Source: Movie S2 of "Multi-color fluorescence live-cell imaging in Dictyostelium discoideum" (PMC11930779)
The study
The authors test newer fluorescent proteins and labels in the social amoeba Dictyostelium discoideum, alone or fused to other proteins, in single cells and in multicellular stages, with the aim of imaging several colours in the same living cells.

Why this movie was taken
It is the five-colour test. Ax4-derived cells carry five tagged probes. Slugs developed for about 20 h were broken up through a syringe needle, and the cells were loaded into a chamber 2.5 µm high and imaged by spinning-disk confocal. Top row: merge (left); mitochondria, GcvH1(N99)-mTagBFP2, cyan (middle); F-actin, LSSmGFP-Lifeact, green (right). Bottom row: Golgi marker Golvesin-Achilles, yellow (left); plasma membrane, PKBR1(N150)-mScarlet-I, magenta (middle); nuclei, HistoneH1-miRFP670nano3, red (right). Estimated signal leaking between channels was subtracted from green and yellow. Frames are 10 s apart; the printed clock (min:s) runs from 00:00 to 20:00. Scale bar 10 µm.

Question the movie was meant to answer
Where does each of the five probes appear in living slug-derived cells, and how do the labelled structures and the cells change over time?

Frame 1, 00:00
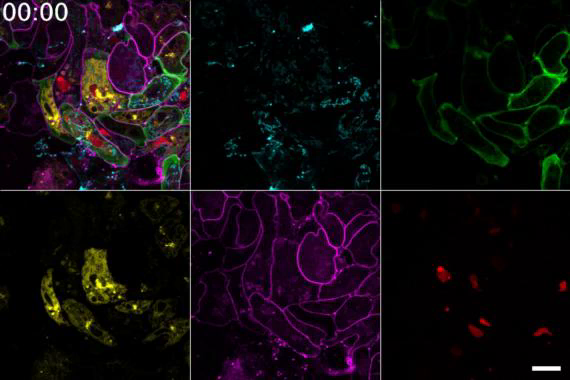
These Dictyostelium cells came from a slug, a migrating multicellular body that starving amoebae build by aggregating. In an intact slug, cells adhere, crawl together under cAMP signalling and differentiate into prestalk and prespore types; here the needle has broken up that tissue, and the five probes test how single cells and their organelles behave afterwards. The low chamber flattens the cells, so they spread wide.

At the start many cells lie packed side by side, several of them elongated, with PKBR1(N150) tracing nearly every plasma membrane and sharing long borders between neighbours. Lifeact marks a thin actin cortex, thickened at some cell ends and contacts, where protrusion or adhesion is probably under way; one still cannot tell which. GcvH1 labels scattered short rods and dots, a fragmented mitochondrial population. Golvesin concentrates in compact clusters, often close to the histone H1-marked nucleus, as expected for the Golgi, but also fills the cell body of the brightest expressers, leaving nuclei and vacuoles as dark holes.

Probe levels differ sharply between neighbours: one large, rounded cell has a strong membrane signal but almost no Golvesin. Uneven expression is the likeliest reason, though cell type or focal height could contribute.

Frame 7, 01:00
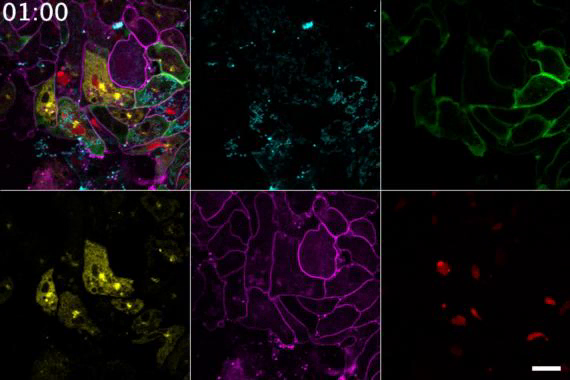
The cells are crawling past one another, and their motion now reveals polarity. The elongated cell below the bright Golvesin cell pulls in its lower end by roughly 10 µm in the minute while its opposite end broadens. Its nucleus and Golgi shift the same way, with the Golgi on the leading side. The actin-thick lower tip is therefore a retracting rear, and PKBR1-positive specks gather against this tip and travel with it, perhaps membrane bunching up or about to be shed. At the field's lower edge, another Lifeact-rich end withdraws out of view at a similar speed, and a neighbour extends into the space it leaves. In other Dictyostelium work, myosin II contracts such rear cortex; myosin is unlabelled here.

Mitochondria move with their cells, except for GcvH1 clusters in the membrane-poor lower area, which stay put and are probably remnants of cells damaged during dissociation. The large rounded cell barely moves, so motility varies between neighbours.

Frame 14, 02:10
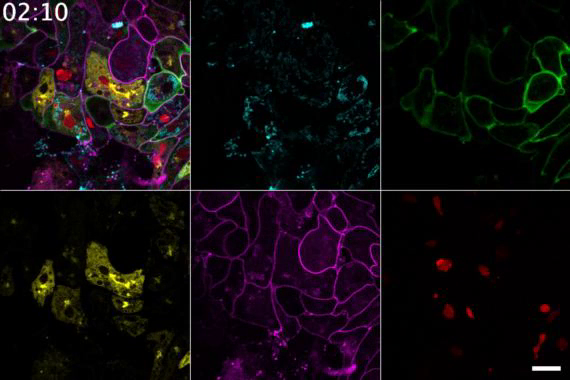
Several crawling cells shorten and round up while others keep pushing through the packed layer, so their organelles must reshape with them. The polarised cell from the last note keeps drawing in its Lifeact-rich lower tip, supporting its identity as the rear, and becomes compact. The dark-bodied cell beside it shortens likewise. A mitochondria-rich cell further along turns from a wedge into an oval with a bright continuous actin cortex, its GcvH1 signal around a dark centre. Cortical contraction probably drives this rounding.

Near the lower edge, a crescent nucleus bends and stretches into a dumbbell pointing along the cell's new axis, with the Golgi close by. The gradual bending suggests squeezing between neighbours more than division, though two overlapping nuclei are possible.

In the brightest Golvesin region, compact Golgi clusters spread into a branched band as its lobe extends, so the Golgi is remodelling or tilting into the focal plane. A strongly Golvesin-positive cell also enters at the edge.

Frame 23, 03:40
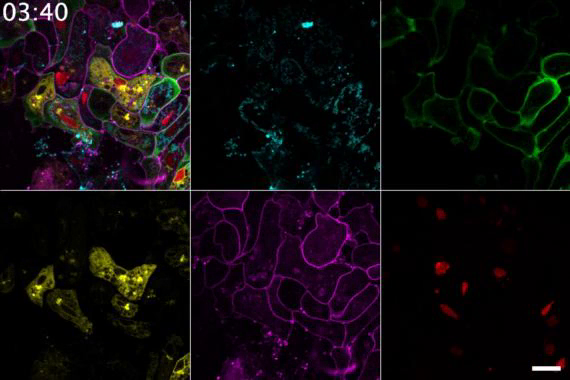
The cells keep crawling, and the rounding noted earlier proves reversible. The mitochondria-rich oval cell lengthens again and pushes its lower end between neighbours. A Lifeact-filled zone with few GcvH1-labelled mitochondria occupies that end, as expected of an actin-filled pseudopod that excludes organelles. Lifeact also thickens at its opposite end, so actin enrichment alone does not separate front from rear.

Near the lower edge, the dumbbell nucleus stretches further and leaves the field within about a minute as one connected body, with its Golgi on the leading side. This strengthens the reading of a nucleus deformed during migration and weakens that of division.

In the brightest Golvesin region, the nucleus moves roughly 5 µm into the lobe holding the Golgi while the connection to the upper lobe narrows. If this is one cell, its contents are probably shifting forward ahead of a trailing rear; the Golgi band breaks up into separate clusters. The stranded GcvH1 clusters still do not move, supporting debris.

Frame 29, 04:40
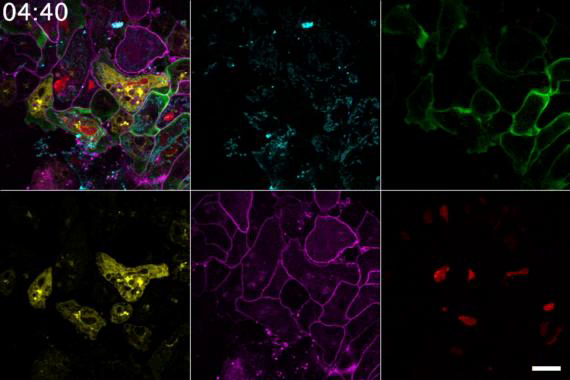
Neighbours trade space: one cell withdraws and the next pushes into the gap. The mitochondria-rich cell now shows its polarity, because its upper, Lifeact-thick end draws back about 5 µm while its lower pseudopod advances. That upper cap is therefore a retracting rear.

Beside this rear, the bright Golvesin cell drives a blunt arm past the large rounded cell, and its nucleus stretches steadily along the arm, from about 4 to 9 µm long over the minute, into a thin rod. Confinement between neighbours probably squeezes it. The Golgi clusters stay behind in the vacuole-rich body, so a Golgi ahead of the nucleus, as noted in other cells, is not a fixed rule here.

A Lifeact-poor cell pulls its lower end out from beneath the dark-bodied cell, and its wedge-shaped nucleus follows by about 5 µm. A Lifeact-rich protrusion then occupies the vacated junction; its owner is unclear. The dim Golvesin cell, which is the polarised cell of the first minutes, reverses: it carries its nucleus about 8 µm toward the debris area, on the side of its former rear, with the Golgi now trailing. Front and rear are therefore not fixed in this cell. The strongly Golvesin-positive cell that entered at the lower edge leaves the field.

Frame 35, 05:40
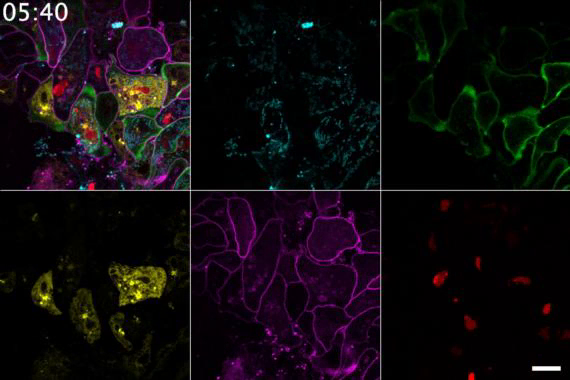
The bright Golvesin cell now draws its body into the arm it built, and its nucleus recovers. The arm broadens over the minute while the opposite upper lobe retracts about 4 µm, leaving a compact block. The rod-like nucleus shortens and thickens, so the squeezing was elastic or at least largely reversible. Its Golgi clusters remain spread through the vacuole-rich body.

The dim Golvesin cell repolarises: its outer end retracts while a Lifeact cap, nearly free of Golvesin and mitochondria, pushes upward beside the dark-bodied cell. That probably identifies it as the owner of the junction protrusion left unassigned earlier. A second Lifeact-rich lobe reaches into the debris, so two fronts may compete.

The mitochondria-rich cell widens and drives actin-rich edges outward, and the small Golvesin cell beside it is squashed from round to a strip, its Golgi elongating with it. Above, a membrane-bright cell slides its tip about 9 µm between neighbours, and a nucleus enters from below.

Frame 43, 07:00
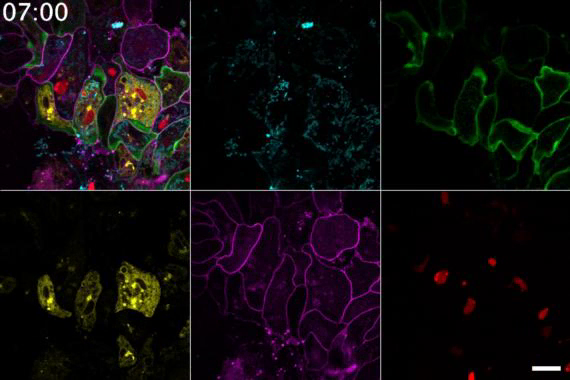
The dim Golvesin cell settles its competition between fronts: the upper one wins. Its Lifeact cap advances about 7 µm, its nucleus follows by about 6 µm, and the lobe in the debris withdraws. Mitochondria now crowd ahead of the nucleus just behind the cap, so they are carried forward but kept out of the actin-filled edge. The dark-bodied neighbour becomes narrower, probably squeezed passively.

The mitochondria-rich cell spreads its Lifeact-lined edge toward the dark-bodied cell. The small Golvesin cell slips out of that closing gap into the debris area and broadens again, while its Golgi opens into an arc. Whether it crawls or is pushed remains unclear.

The membrane-bright cell turns its advancing tip sideways above the strongly Golvesin-positive cell; its nucleus follows and bends. The bright Golvesin cell's arm retreats about 3 µm as a Lifeact-rich neighbour moves in, and the cell extends at its lower side, so that earlier advance was not sustained.

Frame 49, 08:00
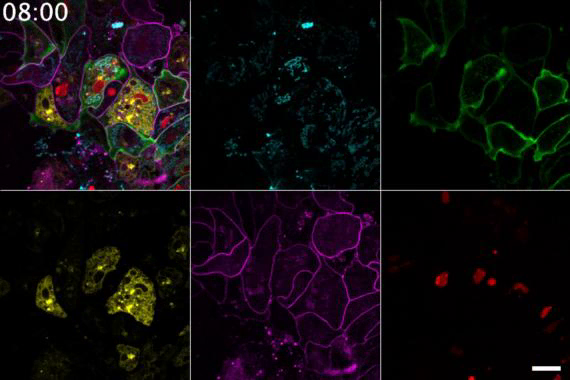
The dim Golvesin cell confirms its upper front by moving there wholesale: its rear lets go of the debris area, and its nucleus travels about 11 µm in the minute. Its Lifeact-rich cap swings toward the large rounded cell, so the cell bends into a hook. GcvH1-labelled mitochondria now lie in clusters on both sides of the nucleus. A small histone H1 body moves forward with it, perhaps a nuclear fragment or ingested debris.

Inside the hook, a Lifeact-poor cell slides the opposite way, carrying its round nucleus about 7 µm down between the two Golvesin cells. Opposite movement argues against one shared guidance direction here. The dark-bodied cell shifts into the space left by the departing rear.

The bright Golvesin cell, hemmed in on that flank, tapers to a triangle and its nucleus curves into an arc, probably around a vacuole. Near the upper edge, the membrane-bright cell flattens sideways as a Lifeact-rich neighbour broadens above it.

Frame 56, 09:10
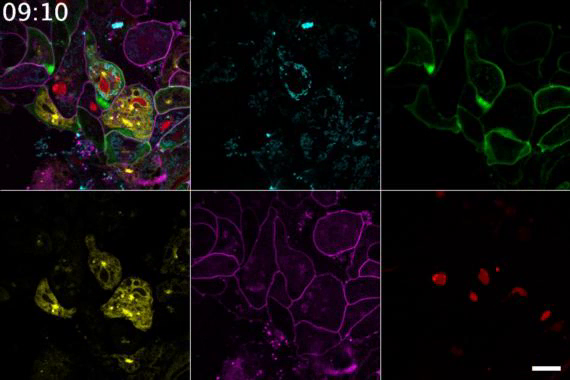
The dim Golvesin cell makes a U-turn without losing polarity. Its Lifeact cap stays lit while it swings around the cortex, from facing the large rounded cell to pointing back down between the dark-bodied and bright Golvesin cells. Meanwhile the lower rear lobe withdraws and the opposite side narrows into a tail. This suggests the existing front was steered around rather than dismantled and rebuilt. The nucleus ends close to where it started, now elongated along the new axis, with the Golgi on its rear side and mitochondria in a ring around both, still excluded from the cap.

The Lifeact-poor cell keeps sliding about 8 µm ahead of this cap, so the turning cell may be following it, through contact or a released signal, or simply taking the path it opens.

The bright Golvesin cell loses its pointed top and becomes blockier. The Golvesin cell at the debris edge flattens, its Golgi compressed to a bar, probably by the mitochondria-rich cell. Near the upper side, a neighbour's Lifeact-rich tip advances about 7 µm.

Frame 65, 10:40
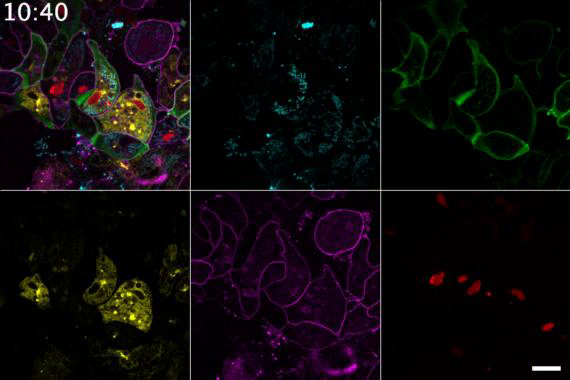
The dim Golvesin cell steers again, curling its front toward the Lifeact-poor cell. That neighbour stops sliding ahead of the cap and turns up past it, its nucleus travelling about 7 µm into the hollow of the curl, so it is no longer a leader. Because the Lifeact cap turns with it, contact or a local signal looks more likely than simple use of a vacated path, though mechanical deflection remains possible. The turning cell's nucleus follows by about 5 µm, with the Golgi still behind it; the mitochondrial ring opens into groups, still excluded from the cap.

The strongly Golvesin-positive cell draws its cytoplasm back about 10 µm from its inner end, while the neighbouring cell with the large nucleus pushes a lobe down between it and the dark-bodied cell. The mitochondria-rich cell lengthens into a lens with Lifeact at both tips. The bright Golvesin cell raises a narrow, Lifeact-lined point largely free of Golvesin, while its arced nucleus straightens, again showing reversible deformation. At the field's edge, Lifeact-rich cells withdraw and a Lifeact-poor neighbour broadens.

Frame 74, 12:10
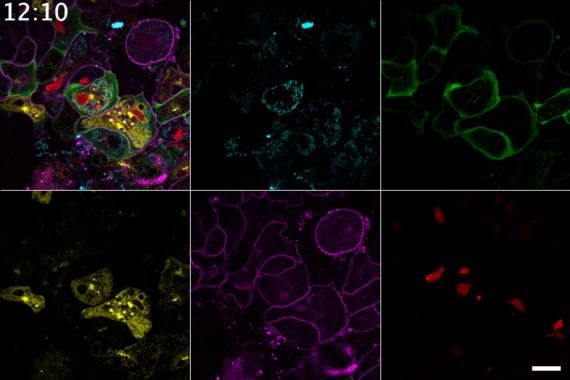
The dim Golvesin cell stops curling and gathers itself up: its long upper tail retracts about 12 µm while its front pushes into the hollow, leaving a compact, nearly round cell. Lifeact thickens where the tail was drawn in as well as at the front, consistent with cortical contraction at the rear. Its nucleus rounds and moves about 4 µm frontward, the small histone H1 body following, while mitochondria close again into a ring outside the cap. The Lifeact-poor cell, caught in the hollow, is flattened to a lens, which fits mechanical pushing; attraction is not excluded.

The mitochondria-rich cell shifts about 6 µm toward the debris, its inner, Lifeact-thick tip acting as rear. The bright Golvesin cell fills the vacated space and abandons its upper point, which was short-lived. It also drives an arm about 7 µm between its two neighbours; a Golvesin-poor tip leads and cytoplasm then fills it. The strongly Golvesin-positive cell stretches outward to the field edge.

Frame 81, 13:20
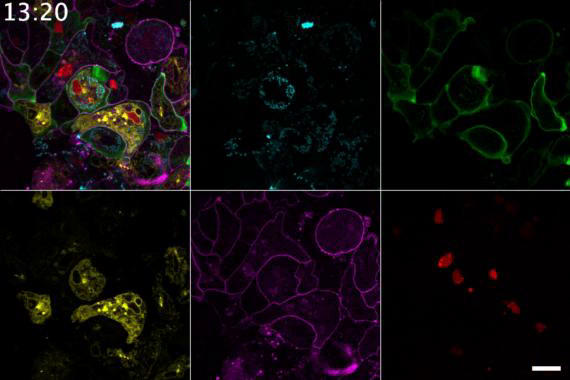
The dim Golvesin cell turns its compact shape into a forward push, and the Lifeact-poor cell trapped in its hollow is displaced. Lifeact first swells at the cell's left shoulder, then sweeps across the hollow as a dense block nearly free of Golvesin and mitochondria, while the opposite actin-lined corner withdraws. The Lifeact-poor nucleus moves about 10 µm sideways, out of the hollow, as the block fills the vacated space. This timing fits pushing, though escape by active crawling is possible. The pushing cell's own nucleus rises only about 4 µm, toward the shoulder where the block began, and does not yet follow its sideways sweep; a rounded mitochondrial ring surrounds it.

The bright Golvesin cell lengthens its arm slightly and arches over the mitochondria-rich cell, its lower lobe tapering. The strongly Golvesin-positive cell pulls its outer end in from the field edge by roughly 7 µm and becomes compact. On the opposite flank, a Lifeact-rich cell swings round and extends about 10 µm along its neighbours; its Golgi stretches along the new axis. Lifeact marks both its tips, so front and rear remain uncertain.

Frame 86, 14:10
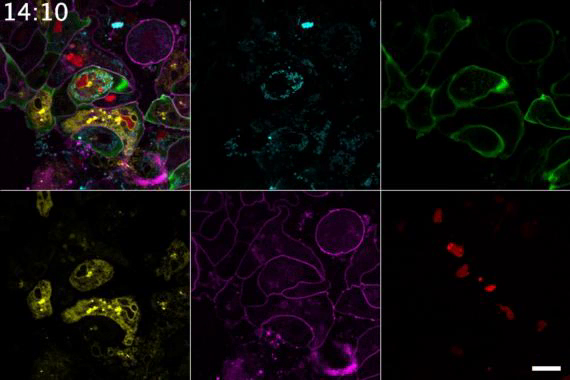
The dim Golvesin cell gives its push a single direction, stretching from a round body into a teardrop with the Lifeact cap at its point. The cap travels about 9 µm from the upper side to this tip while the nucleus moves only about 3 µm, so the front leads and the cell body lags. The mitochondrial ring lengthens behind the cap and still stays out of it; the small histone H1 body shifts ahead of the nucleus. The Lifeact-poor cell is squashed into a strip against the bright Golvesin cell, its flattened nucleus slipping about 5 µm sideways, which again fits pushing but does not exclude crawling.

On the opposite flank, the Lifeact-rich cell whose polarity was uncertain retracts its upper tip by about 8 µm, accelerating as it goes, and bulges toward the bright Golvesin cell. That tip now behaves as a rear, probably after a failed front. The bright Golvesin cell's arm gains about 3 µm, with Golgi clusters spread along it.

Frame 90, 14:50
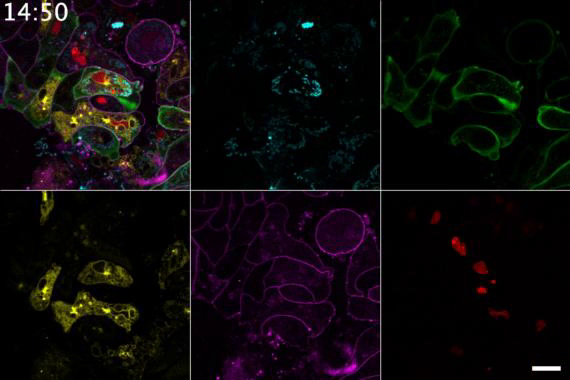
The dim Golvesin cell steers again, and its body now catches up with its front. The Lifeact cap leaves the teardrop's point and slides onto the lower flank, curling around the end of the Lifeact-poor cell, while the old point keeps only small Lifeact spikes. The nucleus advances about 6 µm, and mitochondria crowd into the upper corner the cap vacated. They therefore probably enter wherever dense actin clears. The Lifeact-poor cell shortens and thickens from strip to oval as its nucleus backs about 3 µm away from the cap, again consistent with pushing.

The bright Golvesin cell pulls in its lower lobe by about 4 µm, mostly in the last 10–20 s, while its arm broadens and gains roughly 4 µm. Its nucleus flattens and creeps about 3 µm toward the arm, and the mitochondria-rich cell bulges into the vacated gap.

The Lifeact-rich cell on the opposite flank draws its inner end back another 5 µm toward the field edge, which supports that end as its rear. The strongly Golvesin-positive cell extends its upper end by about 6 µm between neighbours and draws in its lower end by about 3 µm.

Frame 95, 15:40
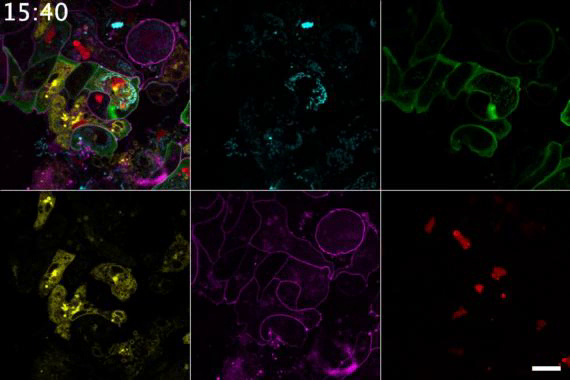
The bright Golvesin cell commits to its arm and moves its body into it. Its nucleus travels steadily about 14 µm in 50 s, from the old body through the narrow neck into the arm, passing as a thin rod and thickening once through, and most Golgi clusters gather there too. The old body, now the rear, thins to a strand ending in a Lifeact-lined knob that still holds a vacuole. The neck lies where the dim Golvesin cell's Lifeact cap and the mitochondria-rich cell converge, so squeezing may help drive the contents forward, although rear contraction or traction from the front would look similar.

The dim Golvesin cell keeps curling. Its cap moves about 6 µm further beneath the Lifeact-poor cell, while its rear corner withdraws a similar distance and the dark-bodied cell occupies the space. The nucleus swings about 6 µm outward, and mitochondria gather into a crescent along the outer side. The Lifeact-poor cell rounds up, its nucleus barely moving: it is now cupped more than displaced, with no sign of complete engulfment.

The strongly Golvesin-positive cell extends its upper end another 5 µm, supporting that end as its front.

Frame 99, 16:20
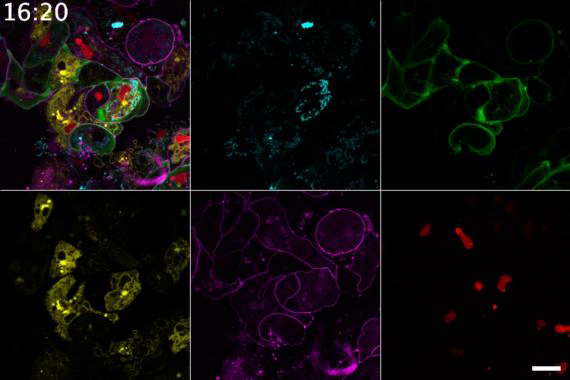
The dim Golvesin cell uncurls and opens a second front opposite its old one. Within about 10 s its outer membrane lifts away from the mitochondrial crescent, and over the next half minute the gap becomes a clear zone 3–4 µm wide, filled with weak Lifeact but no mitochondria. A fainter outer edge appears beyond a brighter inner actin line early on, so this may start as a bleb. In other confined Dictyostelium, single blebs inflate and rebuild cortex within seconds (PMC5051935), so the slower widening would need repeated blebs or a broad pseudopod. The dense Lifeact block persists against the Lifeact-poor cell, shifting about 4 µm. The cell's upper arm withdraws, its nucleus moves down about 4 µm and the mitochondria open into a long ring. The dark-bodied cell slides into the vacated space, and the Lifeact-poor cell lengthens from round to lens, its nucleus almost still, as expected when confinement eases.

The bright Golvesin cell draws its nucleus another 3 µm beyond the neck, where it rounds up, while the knob behind shrinks, so the old body is being retracted as a tail. The strongly Golvesin-positive cell retracts its lower tip about 6 µm, confirming it as rear.

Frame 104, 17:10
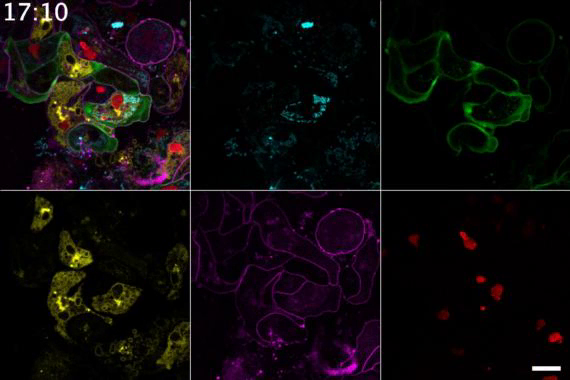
The dim Golvesin cell is now stretched between two actin fronts, and neither has yet won. Its original Lifeact block moves another 5 µm sideways beneath the Lifeact-poor cell, while the outer clear zone persists, advances slightly and fills with more Lifeact. Mitochondria pack against its inner boundary instead of entering. A bleb, if that was the start, has therefore been stabilised by actin or become a pseudopod. The upper arm is drawn in, and the nucleus rounds up and shifts about 4 µm toward the older front, with the small histone H1 body. Freed from the cup, the Lifeact-poor cell spreads over the top, its nucleus rising about 2 µm.

The strongly Golvesin-positive cell, now just above the bright Golvesin cell, shifts its Golgi about 6 µm toward the dark-bodied cell, behind a dense Lifeact patch that is probably its new front. The bright cell's old rear survives as a thin trailing tether. Farther out, a Lifeact-lined cell retracts its upper end about 5 µm, and its nucleus shifts similarly.

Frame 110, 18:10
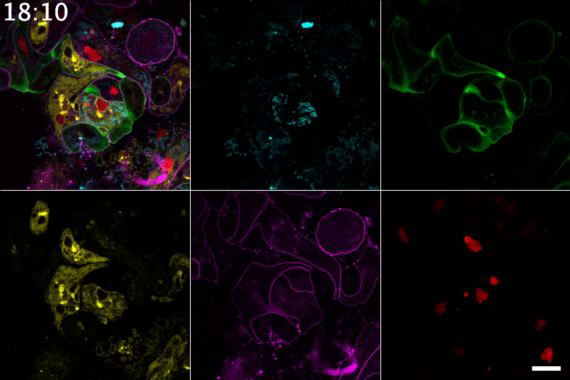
The cells around the dim Golvesin cell now turn together in one direction, like a slow vortex. The dim cell's older Lifeact block climbs about 6 µm around the Lifeact-poor cell's flank, while its opposite front draws in from the side and slides down beside the mitochondria-rich cell. There, late on, a membrane-bound lobe appears nearly empty and fills with Lifeact within about 10 s, again bleb-like. Both fronts survive, but the nucleus follows the older one by about 5 µm.

The Lifeact-poor nucleus shifts about 5 µm ahead of the block, and the dark-bodied cell swings from above to the outer flank, into the space the second front vacates. The upper Golvesin-rich cell's Lifeact patch advances about 9 µm with the turn, supporting it as a front; its Golgi lags. Rotating groups are known in Dictyostelium; here mutual following or pushing within confinement could explain it.

The bright Golvesin cell's tether can no longer be followed as a strand, but its Golvesin-rimmed, vacuole-like end stays pinned between the dim and mitochondria-rich cells. It may be cut off or still joined outside the focal plane. The cell extends a new upper lobe about 8 µm.

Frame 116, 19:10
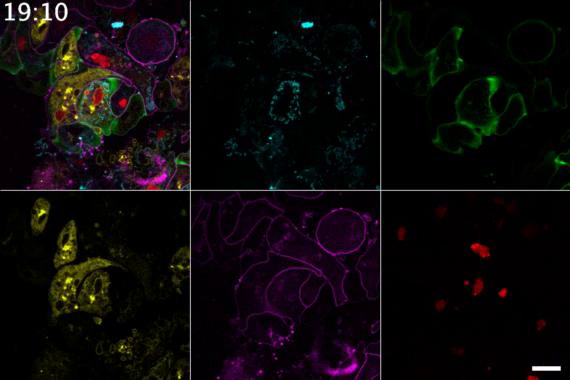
The cells around the dim Golvesin cell keep turning together, and this cell now commits to one front. Its older Lifeact block slides steadily about 8 µm beneath the arching membrane while the opposite clear lobe persists at first, then shrinks in the last 20 s or so. The cell narrows, its nucleus elongates and shifts about 3 µm toward the leading side, and mitochondria draw into a tall ring, still outside the dense actin. Ahead of the block, the Lifeact-poor nucleus moves about 5–6 µm the same way and the dark-bodied cell swings down the outer flank, consistent with a push or following in sequence.

The upper Golvesin-rich cell drops out: its pointed, Lifeact-bright tip pulls back roughly 15 µm while its opposite end extends a few µm with new Lifeact. That front was short-lived, and the tip now behaves as a rear. The bright Golvesin cell fills the space, sending a thin arc about 8 µm over the rotating cells, its nucleus staying behind. Near the lower edge, a Golvesin-positive cell carries its nucleus almost out of view.

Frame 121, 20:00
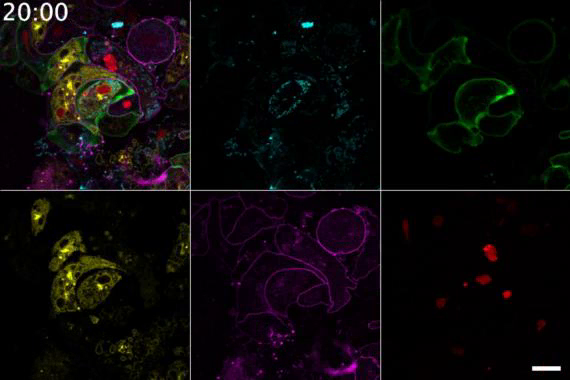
The dim Golvesin cell consolidates its single front, turning its body behind the steered actin cap. The Lifeact block travels another 6 µm around the curve and tapers into a dense wedge. The opposite lobe shrinks to a small point, confirming that front has lost. The nucleus follows by about 3 µm and rotates from upright to nearly aligned with the new axis, and the mitochondrial ring tilts likewise, crowding behind the wedge without entering it. The small histone H1 body stays behind, so it is not firmly attached to the nucleus.

The Lifeact-poor cell is flattened beneath the wedge from an upright oval to a lens, although its nucleus shifts only 1–2 µm. It is therefore being deformed more than displaced, probably because the dark-bodied cell blocks it below. That neighbour withdraws its upper end about 7 µm and broadens. The cell with the large nucleus bends around the outside, its nucleus advancing about 4 µm, so turning continues. The upper Golvesin-rich cell shortens and tilts, while the bright Golvesin cell's arc persists without its nucleus following.

